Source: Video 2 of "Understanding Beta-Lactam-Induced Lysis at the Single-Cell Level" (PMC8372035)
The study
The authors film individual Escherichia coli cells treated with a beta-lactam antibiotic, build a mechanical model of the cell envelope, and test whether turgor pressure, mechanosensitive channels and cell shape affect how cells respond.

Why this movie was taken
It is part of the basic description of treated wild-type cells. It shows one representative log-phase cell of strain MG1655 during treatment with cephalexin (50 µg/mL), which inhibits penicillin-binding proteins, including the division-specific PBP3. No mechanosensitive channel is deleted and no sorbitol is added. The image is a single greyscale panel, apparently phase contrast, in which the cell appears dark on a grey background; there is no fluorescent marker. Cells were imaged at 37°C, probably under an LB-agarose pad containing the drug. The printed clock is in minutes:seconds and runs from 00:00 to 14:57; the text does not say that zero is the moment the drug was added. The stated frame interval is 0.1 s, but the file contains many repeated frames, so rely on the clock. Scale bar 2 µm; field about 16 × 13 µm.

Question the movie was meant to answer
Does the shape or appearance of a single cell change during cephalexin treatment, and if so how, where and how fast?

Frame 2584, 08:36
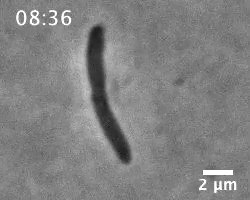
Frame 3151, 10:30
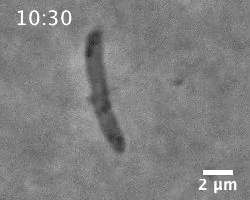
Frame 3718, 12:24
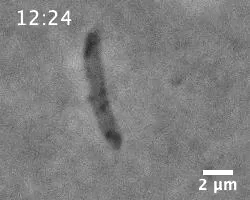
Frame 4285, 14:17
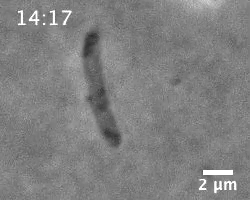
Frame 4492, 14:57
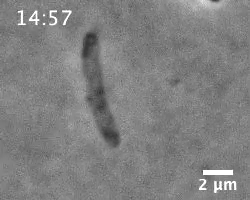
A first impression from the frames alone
The two halves of the ghost contract very unequally: nearly all the post-lysis shortening is in the arm whose pole advanced during growth. The notes treat the 16% shortening as a whole-rod event. With the persistent nub as an internal landmark, the contact sheets suggest something more specific. The arm with the advancing pole shortens by very roughly a quarter, from about 4.7 to 3.5 µm. The other arm loses only about 5-8%, mostly by about 09:24, while the first keeps shortening past 10:30. These are by-eye estimates. Uniform elastic relaxation of one turgor-stretched wall should shorten both arms by a similar fraction. Inference: the nearly still pole may be stuck to the pad or coverslip and hold its arm stretched. Alternatively, the breach or continuing hydrolase activity may extend mainly into one arm, or wall stiffness may differ between the halves. If real, whole-cell shortening is not a clean measure of stored wall strain.

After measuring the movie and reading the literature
Dead bacterial shell shrinks unevenly after bursting
In one filmed E. coli cell burst by an antibiotic, the empty shell kept shortening for minutes and one half lost roughly two to three times as large a share of its length as the other, for a reason that is still untested.

Two tests come first. The idea that the pole which advanced during growth is the one that retracts after death did not generalise: signs agree in 6 of 10 usable cells (Spearman 0.32, p 0.37). The cause could not be tested, because no movie marks the wall or alters adhesion.

What is seen is simpler. In the one cell of this movie, the pale ghost shortens from 142 to 118 px over about six minutes. Measured from the nub, the upper arm loses 8% and the lower arm 25%, with time constants near 76 and 100 s. The lower arm carries about 75% of the loss, not nearly all, and the upper arm was only about 40% done by 09:24.

The nub lies opposite the breach and might be a fold, so I checked other material. Tracking the ghost's own texture, 39 of 42 tracks show more loss below than above; all 30 in the central zone do, at 10-14% against 18-25%. The same tracker recovered an artificial uniform contraction within 0.4 px. One ill-defined patch gave an equal split, three weak tracks reversed, and the tracks all come from one cell. Inequality therefore stands, but nearer twofold than threefold.

A simple stuck upper pole is contradicted: that pole moves in by 6.8 px relative to the pad, while the nub hardly moves along the cell. Mid-cell texture moves 1.2 px where uniform shrinkage predicts about 4.5. Uneven restraint of the middle and upper part would explain this. So would a weaker lower wall, and condensing contents could contribute. I give restraint about 40%.

Elsewhere, 8 of 10 cells (7 of 8 without two poor tracks) retracted clearly more at one tip. These have minute-spaced frames and no wall landmark, so they show unequal tip movement, not unequal strain.

The shortening is slow, and the lower half's loss exceeds the 0-12% of untreated cells in sorbitol. For this cell, ghost length is thus not a clean readout of stored elastic strain.

The source paper shows this cell in Fig. 1D only up to lysis. Figs 2, S5 and S6 and text searches do not report ghost contraction. The nearest paper I opened describes asymmetric adhesion of living E. coli between glass and agarose. What remains new is one uneven ghost with an untested cause. Fluorescent wall marks in many ghosts, on sticky and non-sticky surfaces, would decide it.

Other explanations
1. Real material asymmetry, INFERRED (about 30%): more wall damage, hydrolase activity or a softer envelope in the lower arm. For: lower tip also pulled back more while the bulge grew (about 19 vs 5.5 px in y); needs no link to growth direction, and none was found. Against: bending at the breach contaminates that stage; displacement steepens near both ends, not at the breach. No marker to test it.
2. Landmark effect only (about 10%): nub is a fold and contraction is really even. For: one patch gives 15/16%; 3 of 42 tracks reverse. Against: 39 of 42 tracks and all 30 central ones show the lower part losing more, with a working positive control. The nub does inflate the size.
3. Movement of contents rather than envelope (about 10%): dark material condenses near both tips and dominates the tracks. Against: outer tip edges also move unequally. Not separable in phase contrast.
4. Tilt, defocus or fading edge (about 5%): against, stable lower-tip sharpness and same loss by steepest gradient (71.0 to 53.5 and 71.0 to 64.0 px). Upper-tip edge width did rise from 4.0 to 6.7 px before falling to 4.9, so its exact loss is less certain. No z-stack.
The remainder (about 5%) is unassigned.

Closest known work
Nearest opened: PMC5856753. Living E. coli between glass and agarose adhere asymmetrically, more at the old pole, so the centre of mass shifts as cells elongate. Same: similar mount, one-sided tip movement. Differs: living growing cells. Left as new: unequal, minutes-long contraction of a lysed beta-lactam ghost, in one cell measured with landmarks.
PMC8372035 (source, opened): same cell; ghost contraction not found in the parts examined.
PMC10469335 (opened): outer membrane as load-bearing; no ghost or arm measurement in passages read.
PMC10865782 (abstract only): phage lambda lysis leaves rod-shaped ghosts.
Rojas et al. 2018 on outer-membrane load-bearing is a memory lead; the id tried was unavailable, so length loss on lysis is probably not new but was not checked.

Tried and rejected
- 'The advancing pole retracts' as a rule: 25 automatic tracks, 10 usable (border cells, already faded starts and early peaks excluded). 6 of 10 agree (after drift correction). Counterexamples: no. 9, 10, 15 and 2; no. 15 grew only about 1 px each way, no. 2 is crowded and near equal. Positive: no. 3, by eye 8% vs 20% from its bulge.
- Stage drift in population movies: cumulative medians up to 0.6 px, ghost-stage corrections up to 0.9 px; the counts do not change. Tile medians could be pulled to zero by fixed pattern or still cells. A check, the first attempt, failed on a software error.
- Drift in the main movie: arc length is immune. Speck and background disagree in x (3.8 vs 0.3-3.7 px at frame 4441) and agree in y within about 0.6 px.
- Nub detector jumps in live frames, so pre-lysis arms were not measured from it.
- Tracks from featureless early frames may underestimate motion; the later control shows recovery of a uniform stretch, not of non-uniform strain.

